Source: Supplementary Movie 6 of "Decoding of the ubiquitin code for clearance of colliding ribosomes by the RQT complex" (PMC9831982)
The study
The authors study how the RQT complex, which splits collided ribosomes, deals with ribosomes tagged with ubiquitin. It consists of the RNA helicase Slh1, which has two RecA-like helicase cassettes, and two accessory proteins: Cue3, which has a ubiquitin-binding CUE domain, and Rqt4. They purify the proteins from budding yeast and image single molecules by high-speed atomic force microscopy (HS-AFM).

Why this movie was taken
Part of Cue3, including the CUE domain, is not resolved by cryo-EM. This movie shows Slh1 with Cue3 only, without Rqt4; other movies show Slh1 alone, Cue3 alone and other combinations. No cells, ribosomes or ubiquitin are described in the sample. The proteins lie on mica in buffer at room temperature. It is a single panel after a title card. There is no fluorescence: the orange scale should be surface height, brighter meaning higher (standard for AFM; colour scale not stated). Recorded at 10 frames per second, with a clock in seconds at top left reaching 14 s. The file may repeat frames. The authors say they added arrows naming molecules. Scale not given here.

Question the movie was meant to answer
How do Slh1 and Cue3 look in the complex, and what, if anything, changes in their shape or relative position over time?

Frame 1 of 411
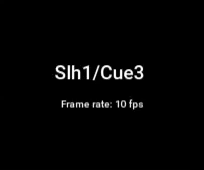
The system is a two-protein part of the yeast RQT complex: the helicase Slh1 bound to its accessory protein Cue3, without Rqt4. In cells, ribosomes that collide on an mRNA are tagged with ubiquitin, and RQT is recruited to split the stalled leading ribosome. Slh1 is the motor; related Ski2-like helicases use ATP to move along RNA, and Slh1 is thought to pull on the mRNA until the ribosomal subunits separate. Its two RecA-like cassettes should form a compact, tall body. Cue3 carries the CUE domain that binds ubiquitin, so it probably helps the motor find tagged ribosomes. Part of Cue3 escapes cryo-EM, which suggests that this region is flexible, since averaging blurs whatever lies differently in each particle.

HS-AFM follows one molecule at a time, so it can ask whether Cue3 stays docked on Slh1 while a mobile part swings or extends around it. With no ribosome or ubiquitin described in the sample, any movement would reflect the complex's own thermal flexibility on mica, limited by adsorption and perhaps nudged by the tip.

No molecule is in view yet: the title card only names Slh1/Cue3 and the 10 fps rate, so the complex's starting shape is still unknown.

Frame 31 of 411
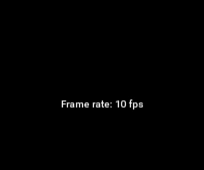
The Slh1/Cue3 complex has not come into view: only the title card has played, with the protein names now gone and the frame rate left, so this interval says nothing about how Cue3 sits on Slh1 or whether either moves.

The stated rate does set what the coming images can tell us. At 10 images per second, each scan takes about 0.1 s, so slow rearrangements, such as Cue3 shifting to a new place on Slh1 and staying there, should be followed step by step. A disordered linker in solution typically fluctuates far faster than this, so a mobile Cue3 segment would probably look different from one scan to the next, or be smeared or missed, unless mica slows it.

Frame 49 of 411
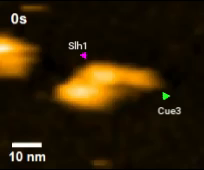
Slh1 and Cue3 lie on the mica as one joined particle at clock 0 s, so in this molecule Cue3 appears docked on the helicase without Rqt4. Slh1, as the authors label it, is the taller part and has two peaks about 9 nm apart. These are probably its two RecA-like cassettes side by side: ribosome-bound Slh1 is a bi-lobed arch of two cassettes (PMC9938168), though height alone cannot say which lobe is which.

Cue3 reaches out as a lower arm, ending about 16 nm from the peak of the upper lobe, which makes the whole complex about 36 nm long, somewhat inflated by the width of the tip. It appears to leave beside that lobe, but its base is not resolved; on the ribosome, Cue3's N-terminal domain sits wedged between the two cassettes, while its CUE domain and later parts are too flexible to see (PMC9938168). Lower material beside the arm's base could be a thin or mobile segment, but one scan cannot tell. An arm held out like this could plausibly let the CUE domain search for ubiquitin while its other end stays anchored to the motor, although the CUE domain itself cannot be located here. This is the starting shape; no movement can be judged yet.

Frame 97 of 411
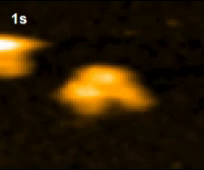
Cue3 stays attached to Slh1 but swings like an arm on a flexible base. For most of this second it only wavers: its outer end bends slightly toward the other Slh1 lobe by 0.3 s, straightens and fills in at its base at 0.5 s, and is gently curved again at 0.7–0.8 s, all within about 3 nm. The arm is caught as a thin, streaky remnant at 0.9 s, and by 1 s the whole arm slants about 20° from its starting direction, with its end displaced by some 6–7 nm. Nearly all of the swing therefore falls within the last 0.1–0.2 s, a sudden jump after a held position and not a steady sweep. Slh1's two peaks remain about 7–9 nm apart on nearly the same axis, so Cue3 has moved relative to the motor rather than the whole complex turning on the mica.

The likely driver is thermal motion, with contact to mica or the motor probably holding the arm between jumps; a push from the tip cannot be excluded. Such mobility would fit cryo-EM's failure to resolve part of Cue3, and might let its ubiquitin-binding domain sample different positions while anchored. The lower Slh1 lobe also changes outline slightly, too little to call a rearrangement.

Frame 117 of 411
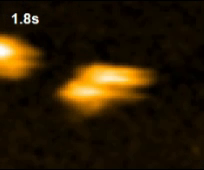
Cue3 has become more mobile while still tethered to Slh1, and its arm no longer holds one direction. It forms a broad mass beside the lower lobe at 1.1 s, then breaks into thin, low streaks reaching farther out at 1.2 s, as expected if the arm moves while the tip is still crossing it. At 1.3 s it fans around the upper lobe with streaks below. It is then caught in new positions: between the two Slh1 lobes at 1.4 s, against the upper lobe at 1.5 s, nearer the lower lobe at 1.7 s, and mostly beside the upper one again at 1.8 s. This back-and-forth looks like thermal sampling around a tether, probably with part of Cue3 briefly lifting off the mica. The neighbouring particle also changes outline, so tip forces may contribute.

Slh1 keeps its two-lobed body, so most of the flexibility lies in Cue3; the upper peak's stretch toward the arm at 1.8 s could be Cue3 lying against it.

The arm appears to join either lobe. That would fit a base in the groove between them, where Cue3's N-terminal domain sits in the ribosome-bound structure (PMC9938168), although the base is not seen here.

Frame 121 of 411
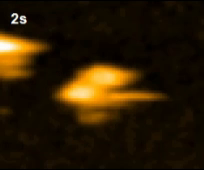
Cue3 keeps switching places beside Slh1 within a single scan interval, still tethered. At 1.9 s the upper lobe loses the stretch it had at 1.8 s, while the lower lobe becomes broader and higher on its outer side, as if Cue3 had moved from one lobe to lie against the other. By 2 s the lower lobe is compact again and Cue3 reaches outward beside it as a thin streak. The streak is only a few scan lines wide and runs along them, so it probably records a moving arm caught briefly, not its true width or length. The extra height is a less certain sign of Cue3, because in the same study's movie of Slh1 alone the helicase also shows brief high ridges and a tapering upper lobe.

Slh1's two peaks stay distinct, so the motor's core appears steady. A low patch beyond the lower lobe stands out at 2 s. It is probably Slh1's own flexible N-terminal region: a similar low, moving patch is labelled so in the movie of Slh1 alone and is missing from the movie of Slh1 without that region, and this domain is also unseen by cryo-EM (PMC9938168). Thermal motion remains the simplest driver, with tip forces possible.

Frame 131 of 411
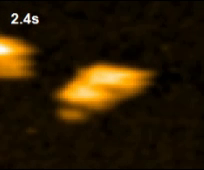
Cue3 goes from reaching outward to lying close against Slh1, still tethered. Its thin extension at 2 s becomes a low, broad mass beside both lobes at 2.1 s, then a tapered arm leaving between them at 2.2 s. At 2.3 s the arm is drawn in and the upper lobe becomes longer and higher on its outer side. That shape largely persists at 2.4 s, so Cue3 may be resting on the motor there, perhaps through weak contacts, although a shape change within that lobe or an uneven tip response cannot be excluded.

Slh1's probable N-terminal region, the low patch beyond the lower lobe, moves too. It merges with the lobe at 2.2 s and reappears some 7–8 nm along its edge, away from the arm, by 2.4 s. The region therefore behaves as a second flexible, tethered part of the complex, free to move without Cue3. Slh1's two-lobed core otherwise holds. A brief detached streak at 2.3 s could be a passing molecule or a glimpse of Cue3's end; its lack of connection leaves this open.

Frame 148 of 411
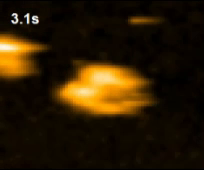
Cue3 probably settles against Slh1 for about half a second, then the complex opens out again. From 2.4 to 2.7 s the upper lobe stays long and high on its outer side, which suggests that Cue3 rests there through weak contacts rather than sampling freely; the mica may help hold it. By 2.8 s that stretch is lower and the lower lobe's peak is higher, so the contact or the lobe's tilt may be changing.

Slh1's probable N-terminal region also moves. It jumps about 10 nm back toward the arm side at 2.5 s, then stays joined to the lower lobe as a bulge until 3 s. At 3.1 s a streaky arm curves outward from this area while the upper lobe keeps a shorter taper, leaving a low gap between them. This arm stands about as high as Cue3's arm did at the start and clearly higher than the N-terminal patch, so Cue3 swinging to the lower lobe is the likelier reading, perhaps passing over or beside that patch. The upper lobe's remaining taper need not be a second Cue3 extension, since Slh1 alone shows a similar one.

Slh1's two peaks stay distinct, so its core remains steady.

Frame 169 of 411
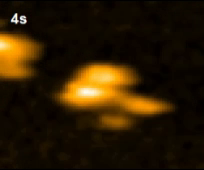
Cue3 alternates between resting against Slh1's upper lobe and reaching away from the motor. The arm points outward at 3.2–3.3 s, lies along the upper lobe at 3.4 s, spreads and streaks outward from 3.5 to 3.7 s, returns to that lobe at 3.8 s and is extended again at 4 s. The upper lobe is compact whenever the arm is clearly out, which strengthens the view that much of its stretch is docked Cue3. These returns suggest weak, reversible contact, although mica could also favour that position.

At 4 s Cue3 ends in a thicker body joined to the lower-lobe side by a lower, thinner neck. The body's centre lies roughly 19 nm from that lobe's peak and its far end about 27 nm. This looks like a folded part on a flexible linker; whether it includes the CUE domain is unknown.

Slh1's probable N-terminal region separates from the lower lobe yet stays nearby, as expected if a linker too thin or mobile to image holds it. Slh1's two peaks keep their spacing; the lower one stands higher at 4 s, perhaps from a slight tilt or a brief uneven tip response.

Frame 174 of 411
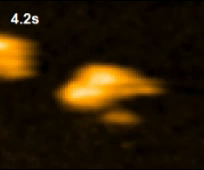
Cue3 swings back toward Slh1's upper lobe without letting go of the motor. Its thick outer body at 4 s is reduced to a thin, low streak along nearly the same direction at 4.1 s, probably because it moved while the tip was crossing it. By 4.2 s the arm leaves between the two lobes and merges with the upper one, its outer part some 7 nm from where it was, still streaky and so probably not settled. Thermal motion on a flexible tether remains the simplest cause.

The folded body I proposed at 4 s is not seen again here, so that reading stays tentative. Slh1's probable N-terminal region shifts only about 2–3 nm and remains separate while the gap to the arm widens, which suggests that it and Cue3's arm are not one rigid piece.

Slh1's peaks keep roughly their spacing. The lower peak loses its extra height by 4.1 s, so that rise was brief, perhaps a rocking of the lobe or mobile protein lying over it, and not a lasting change in the helicase.

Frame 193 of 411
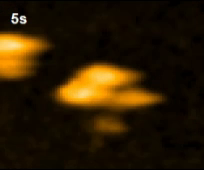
Cue3 completes another cycle of leaving Slh1's upper lobe, returning and leaving again, still tethered. Its arm runs out from the lower lobe at 4.3 s while the upper lobe is compact. From 4.4 s it shifts onto the upper lobe, first partly as a thin streak, and from 4.5 to 4.9 s it lies there as a broad outer mass. By 5 s it has swung back beside the lower lobe.

There Cue3 again ends in a thicker body beyond a lower neck, its centre about 17 nm from the lower peak, close to the 19 nm at 4 s. This recurrence strengthens the idea of a folded part on a flexible linker, and repeated docking on the upper lobe suggests a weak preferred contact.

Slh1's probable N-terminal region draws in toward the lower lobe, closest at about 9 nm from its peak at 4.8 s, then moves away as the arm swings back, so the two still move separately. Slh1 keeps both lobes; the brief high bridge between them at 4.5 s may be overlying Cue3, though a lobe shift is possible.

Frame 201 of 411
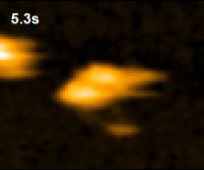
Cue3 swings from Slh1's lower lobe to its upper one in about 0.3 s, still tethered and probably moving back and forth on the way. The thick body beside the lower lobe breaks up at 5.1 s into a broad mass between the lobes and a thin streak below. At 5.2 s Cue3 appears as three prongs along the scan lines, most simply one arm crossing the tip's path several times within one scan, though several segments are possible. By 5.3 s most of it extends from the upper lobe, reaching some 17–20 nm from that peak, with a thin streak below. The neighbouring particle streaks too, so tip disturbance may contribute.

This weakens my earlier link between a stretched upper lobe and docked Cue3: the arm can also reach outward from there.

Slh1's probable N-terminal region drifts about 4–5 nm outward, opposite to the arm's swing across the lobes. A very faint trace toward the lower lobe at 5.3 s might be its linker, but is near background. Slh1's peaks keep their spacing.

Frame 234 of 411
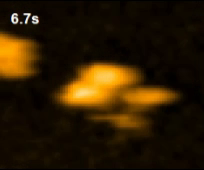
Cue3 folds in against Slh1 and opens out again, and its thick outer part reappears. At 5.4–5.5 s it forms a broad mass beside both lobes. It tapers out along the upper lobe at 5.7 s, is streaked at 5.8 s, and by 6.2 s leaves between the lobes. It is gathered in smoothly again from 6.3 to 6.5 s, a short pause close to the motor, and by 6.7 s it stands out as an elongated body beyond a much lower neck. This third appearance strengthens the idea of a folded part on a flexible linker. Its centre is about 20 nm from the lower peak, against 17–19 nm before, so the reach is similar each time. Drawing in against both lobes argues against a single fixed docking site on the upper lobe.

Slh1's upper lobe flashes high at 5.8 s and its lower one at 6.3 s, each for one scan. Overlying Cue3, rocking of a lobe or an uneven tip response could each do this; Slh1 alone shows similar flashes.

Slh1's probable N-terminal region wanders out to about 24 nm from the lower peak at 5.9 s, then jumps back some 9 nm by 6 s, as a mobile tethered part would; the streak from it at 6.7 s could be linker or a scan artefact. Slh1's peaks keep roughly their spacing, so thermal motion remains the simplest reading.

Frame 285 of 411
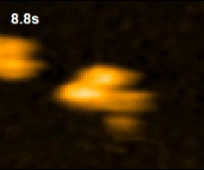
Cue3 keeps sweeping between Slh1's two lobes without coming free. At 7 s it lies against the upper lobe, and at 7.1 s it is drawn in around both. By 7.4 s it extends from the lower lobe, its thick outer part centred some 16–17 nm from that peak and close to Slh1's N-terminal patch; at 7.7 s it lies beside both lobes. It returns to the upper-lobe side at 8.1 s, and by 8.8 s reaches out from the lower lobe as a broad, lower arm, leaving the upper lobe compact. At 8.5 s it arches across both lobes around a lower hollow, so a flexible Cue3 may touch both at once, though motion during the scan could produce a similar outline.

At 8.6 s the hollow is gone and a high ridge runs outward from the upper lobe beside the cleft, for one scan. Cue3 climbing onto the motor could explain it, but Slh1 alone shows very similar brief ridges, so a lobe movement or an uneven tip response is as likely.

Slh1's probable N-terminal region now shifts only 2–3 nm, even with the arm beside it at 7.4 s, perhaps because mica holds it for a while.

Slh1's peaks are back at their usual spacing by 8.7 s; the upper lobe's dip at 8.1 s coincides with dark scan bands, so it need not be a shape change.

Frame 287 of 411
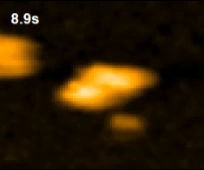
Cue3 leaves its extended position beside Slh1's lower lobe and gathers against the upper one within a single scan step, without separating from the motor. At 8.8 s it is a broad, low arm. By 8.9 s that arm is gone, and the upper lobe has grown wider and higher on its outer side, reaching about 6 nm farther out. Its outline is smooth rather than streaked, so Cue3 probably held still while the tip crossed it.

The upper peak is now a ridge stretching about 5 nm outward and about as high as the lobe usually is, without rising above it. The arm's disappearance at the same moment makes Cue3 lying against or partly over the lobe the simplest reading, although a tilt or shift of the lobe could look the same, since Slh1 alone also varies there. The ridge's inner end remains close to its usual distance from the lower peak, so a change in Slh1's core is not needed.

Slh1's probable N-terminal region moves only about 2 nm and does not follow the arm, so the two flexible parts move independently.

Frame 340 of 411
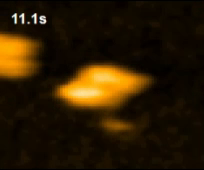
Cue3 alternates between lying close to Slh1 and repeated short excursions beside the lower lobe. By 9.2 s the ridge on the upper lobe is gone and low, uneven material spreads beside the lower lobe, as expected of an arm moving during the scan. By 9.6 s Cue3 is a narrow prong from the upper lobe. At 9.9 s it reaches out beside the lower lobe and meets the low patch there, is drawn in at 10 s, and is out again as a stubby arm at 10.1 s. From 10.2 to 10.5 s the stretched upper lobe returns in nearly the same place, so Cue3 probably rests there for about 0.4 s. It then streaks outward at 10.6 s, fills the space between the lobes at 10.7 s and tapers outward by 11.1 s. These returns suggest weak contacts, perhaps helped by mica.

Slh1's probable N-terminal region is joined at 9.2 s by a streak below the lower lobe and a faint bridge toward the arm. At 9.9 s Cue3's outer part overlaps it, and one scan later the patch is separate again, so this contact did not hold. It later looks smaller and lower, shifting only a few nanometres.

Slh1 keeps two peaks roughly 9 nm apart; their changing relative heights suggest slight rocking or overlying Cue3, with no lasting rearrangement.

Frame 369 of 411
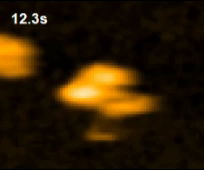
Cue3 swings between Slh1's lobes before a high ridge briefly covers the motor. Its arm shifts from the upper toward the lower lobe by 11.3 s, breaks into outward streaks at 11.5 s, ends in a thicker body beside the lower lobe at 11.6 s, and curves out from the upper lobe at 11.8–11.9 s, much as at the start. At 12 and 12.1 s both peaks are hidden by one very high ridge across the cleft between the lobes, with only a tapering tail where the arm had been. Cue3 passing over Slh1 would explain both the height and the missing arm. However, the movie of Slh1 alone shows a very similar ridge with no Cue3 present, so a brief lobe movement or an overshooting tip, hinted at by a dark band along nearby scan lines at 12.1 s, is at least as likely. The display is also saturated there, so the true height is unknown. By 12.2 s Slh1's two peaks are back about 9 nm apart, arguing against a lasting rearrangement, and at 12.3 s Cue3's thicker body is again beside the lower lobe, its centre about 15 nm from that peak.

Slh1's probable N-terminal region moves about 5 nm between 11.5 and 11.7 s and keeps wandering while staying nearby, so it is not firmly stuck to mica.

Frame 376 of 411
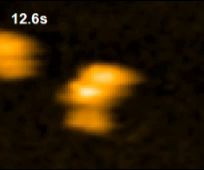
Cue3 leaves its usual sweep between Slh1's lobes and probably swings round to the far side of the lower one, still tethered. It first repeats a familiar cycle, drawing in against both lobes at 12.4 s and reaching out beside the lower lobe at 12.5 s. By 12.6 s that arm is gone, and a broad body stands where Slh1's N-terminal patch lay, about 9–10 nm from the lower peak and joined to that lobe by a lower neck. The body is much larger and higher than the patch, and nearly as high as Cue3's arm was one scan before.

The simplest reading is that Cue3's outer part moved some 12–15 nm within one scan step and met or overlapped the N-terminal region, which had itself moved about 5 nm nearer by 12.4 s. Alternatively, that region rose or unfolded while Cue3 docked along the upper lobe, which now tapers slightly farther outward, but the body's height makes this less likely. Whether the two flexible parts bind each other cannot be told; in the human relatives, the N-terminal region of ASCC3 clasps ASCC2 (PMC7608686), so a contact is at least plausible.

Slh1's two peaks stay distinct near their usual spacing, so the motor's core does not follow Cue3's movement.

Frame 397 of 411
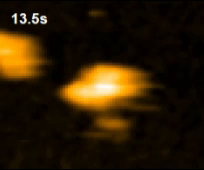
Cue3 probably holds its position on the far side of Slh1's lower lobe for about 0.4–0.5 s, then lets go and returns to its usual side. From 12.6 to 13 s the broad body stays beside that lobe and its neck thickens. Its outline is mostly smooth, so this looks like a temporary resting contact, perhaps helped by mica or by Slh1's N-terminal region, which is not seen separately while Cue3 is there. At 13.1 s the body shrinks and slides, and by 13.2 s it has broken into low streaks, as expected of protein moving during the scan. At 13.3 s an arm again reaches out between the lobes, and a small, low patch is left where the body stood. This exchange, with the body keeping Cue3's height throughout, favours Cue3 having overlapped the N-terminal region.

A detached piece at 13.3 s, centred about 23 nm from the lower peak and higher than the low patch, is gone one scan later. It could be mobile Cue3 or a loosely adsorbed separate molecule.

At 13.5 s a high ridge again crosses Slh1's cleft, as at 12–12.1 s. It spans few scan lines, so Cue3 overlying the motor, a brief lobe shift and a tip effect all remain possible; Slh1 alone shows similar ridges.

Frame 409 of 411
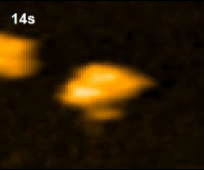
Cue3 ends spread between Slh1's two lobes, still tethered. The high ridge over the cleft is fading by 13.6 s, when the upper peak lies farther out and two prongs extend. By 13.7 s both peaks are back about 9 nm apart, so the ridge was a brief event and not a lasting change in Slh1; whether Cue3 lay over the motor or a lobe moved cannot be told. Thin streaks at 13.7 and 13.8 s suggest an arm moving during the scan; the detached one behind the lower lobe shares the arm's scan lines, so it may be a tip effect. By 13.9 s the material merges into one broad arm, which persists at 14 s with a smooth edge, as if resting.

Slh1's probable N-terminal region moves about 4–5 nm inward and joins the lower lobe by a low bridge, as a part tethered to that motor should be able to do.

Over 14 s, Cue3 has repeatedly changed position around a two-lobed motor. Thermal flexibility would explain this and could help its CUE domain search for ubiquitin, though no binding was tested here.

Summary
Slh1 is the helicase motor thought to split collided ribosomes in cells by pulling on mRNA (PMC9938168). Cue3 is its ubiquitin-binding partner. Here they form one particle without Rqt4: a taller, two-lobed Slh1 with a lower Cue3 arm. The arm wavered for 0.9 s, swung about 20° by 1 s, then broke into streaks and switched between the lobes from 1.1 to 2 s, as expected of protein moving during a scan. It probably rested along the upper lobe at about 2.4–2.7, 4.5–4.9, 8.9 and 10.2–10.5 s, and reached out with a thicker end at 4, 5, 6.7 and 12.3 s. From 12.6 to 13 s it probably lay on the far side of the lower lobe, and it ended as a broad arm at 14 s. A second, lower patch near the lower lobe is probably Slh1's flexible N-terminal region. Brief high ridges crossed or flanked the cleft at 8.6, 12–12.1 and 13.5 s; Slh1 alone shows similar ones, so they do not prove that Cue3 climbed onto the motor. Slh1's peaks usually stayed about 9 nm apart. Thermal motion on a flexible tether is the simplest driver, perhaps slowed by mica or nudged by the tip.

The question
The movie answers this partly. Slh1 looks like two adjacent high lobes, probably its helicase cassettes, and Cue3 like a lower, mobile arm beside them (labelled at 0 s, frame 49). Cue3 changes position repeatedly: thin and extended at 2 s (frame 121), thick-ended at 5 s (frame 193), gathered on the upper lobe at 8.9 s (frame 287), beyond the lower lobe at 12.6 s (frame 376) and broad between the lobes at 14 s (frame 409). Slh1's core shows no lasting rearrangement, although brief tilts or lobe shifts cannot be excluded, and its probable N-terminal region moves on its own. The CUE domain and Cue3's attachment site are not identified here; on the ribosome, Cue3's N-terminal domain lies between the two cassettes (PMC9938168), which would fit an arm that can join either lobe. One complex on mica cannot show how typical this is, or whether the mobility helps ubiquitin binding.

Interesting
1. Cue3's outer part recurs as a thick body beyond a lower neck (4, 5 and 6.7 s; centre about 17–20 nm from the lower peak). It could be a folded domain, such as the CUE domain or the four-helix bundle that cryo-EM cannot see (PMC9938168), on a flexible linker. Confidence is moderate for the shape and low for its identity. Delete or tag the CUE domain, or shorten the linker, and repeat HS-AFM.

2. Cue3 returns to Slh1's upper lobe and pauses there for up to about 0.4 s. Weak, reversible docking could limit its search for ubiquitin. Confidence is low to moderate, because mica or lobe tilt could contribute and Slh1 alone also shows a tapering upper lobe and high ridges. Measure dwell times in many complexes and in Slh1 alone, vary salt and tip force, and test contacts by crosslinking mass spectrometry and in solution by FRET.

3. A low patch stays near the lower lobe, often moving separately from the arm. The same study's movie of Slh1 alone labels a similar patch as the N terminus, and truncated Slh1 lacks it, so confidence that it is Slh1's N-terminal region is moderate to high. At 9.9 and 12.6 s Cue3 seems to overlap it, and the human relatives bind through the matching region (PMC7608686). Imaging Cue3 on Slh1 without its N terminus would show whether this contact helps hold Cue3 on the motor.

